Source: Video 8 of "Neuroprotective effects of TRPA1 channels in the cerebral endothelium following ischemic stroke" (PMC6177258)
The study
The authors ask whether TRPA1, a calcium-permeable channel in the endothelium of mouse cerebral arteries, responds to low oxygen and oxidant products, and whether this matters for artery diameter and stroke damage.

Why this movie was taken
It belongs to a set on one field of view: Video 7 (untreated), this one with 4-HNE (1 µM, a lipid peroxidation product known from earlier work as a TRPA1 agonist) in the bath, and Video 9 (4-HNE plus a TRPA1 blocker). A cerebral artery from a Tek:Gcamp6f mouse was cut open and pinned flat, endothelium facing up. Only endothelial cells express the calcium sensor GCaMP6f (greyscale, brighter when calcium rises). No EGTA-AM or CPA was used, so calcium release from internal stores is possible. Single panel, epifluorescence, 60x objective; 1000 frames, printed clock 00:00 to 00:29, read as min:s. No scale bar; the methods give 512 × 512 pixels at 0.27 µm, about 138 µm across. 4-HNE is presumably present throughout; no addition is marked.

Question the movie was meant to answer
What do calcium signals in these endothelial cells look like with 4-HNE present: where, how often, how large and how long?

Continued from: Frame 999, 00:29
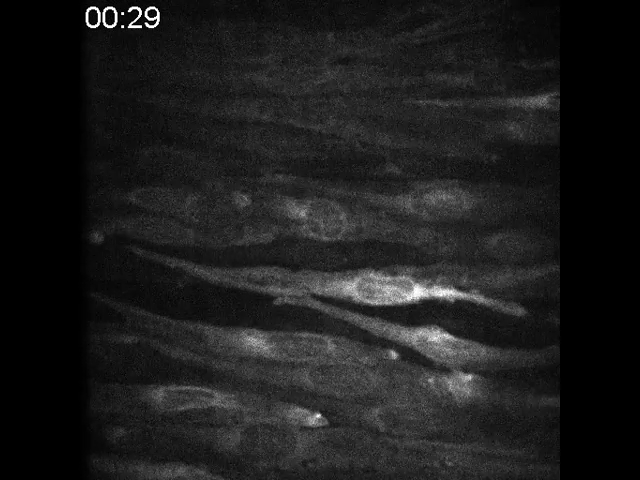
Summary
The endothelium of this opened cerebral artery produces brief, local calcium rises that the GCaMP6f sensor reports, while most cytoplasm stays near rest. Events are present from the first second, and the same sites then fire repeatedly. The nuclear pole of the cell bordering the gap built a patch over 10 µm long at 00:09, flared to nearly three times rest at 00:11, fired several more times to 00:14, weakly at 00:16, and again at 00:29. The tapered end of a lower cell fired by 00:01 and at 00:03, was almost silent from about 00:05 to 00:09, then burst at gaps of about 0.4–3.4 s to the end. Most events faded in well under a second, so closing channels, dilution and calcium pumping probably reset each site quickly; GCaMP6f's own decay limits how fast a fall can look. No whole-cell wave appeared. The spindle cell bodies changed only with small whole-field focus shifts, but their arms fired repeatedly, to about 2.5 times rest. TRPA1 influx, possibly amplified by IP3 receptors, fits: both lie together in endothelial projections toward muscle in cerebral arteries, where the signal opens calcium-activated potassium channels (PMC8151290). Neither channel identity nor muscle relaxation was visible here.

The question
The movie answers this largely. With 4-HNE present, calcium rises at nuclear poles, cell margins, tapered ends and thin processes in many cells. Counting rises of at least 80% over at least 12 µm² gives about 200 events in 29 s (about 7 per second) from about 55 sites, most of which fired more than once. Half-height duration is typically about 0.2 s (middle half 0.12–0.24 s); time above a low threshold is usually 0.1–0.5 s, and bursts of overlapping events last a second or more. Repeat gaps at one site are irregular, with a median near 2.6 s. Most events are 5–10 µm long, but a minority reach 15–20 µm. Peak rises are commonly 0.8–2-fold above rest, up to about 4-fold; counts depend on threshold and display scaling.

The companion recording of this field, counted the same way, shows about 40–50 events, roughly a quarter as many, which fits more activity with 4-HNE but is one field. The files supplied as Videos 7 and 9 show the same frames, with the same events at the same moments at different contrast. They are therefore one comparison, not two; its treatment is uncertain, and the effect of the TRPA1 blocker cannot be judged from these files.

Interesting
1. Nuclear poles fire repeatedly, and one neighbouring cell's event at 00:14 formed a curved perinuclear band whose far end brightened while its core did not. This could be IP3-receptor release from ER; I am moderately sure of the location but not the source. Emptying stores with CPA, blocking IP3 receptors and removing bath calcium, each with 4-HNE, plus confocal imaging with an ER label, would separate release from influx.

2. The tapered end keeps a small bright spot and bursts from it, with calcium spreading up to about 12 µm back into its cell but not past the tip. It may hold clustered channels at a cell junction or a projection toward muscle. I am confident that it recurs, not why. Labelling TRPA1, junctions and projections afterwards in this same field would test this.

3. Several events lit 15–20 µm: a thin process at 00:16, whose lit stretch grew from under 5 µm within about 0.3 s; a margin above the gap at 00:01 and 00:02; and the second spindle cell's arm at 00:03, from two spots at once. Sites may recruit one another along narrow cytoplasm, or several may open together. I am fairly sure of the lengths, not the mechanism. Fast line scans with and without EGTA-AM, which limits calcium spread between sites, would show whether activity propagates.

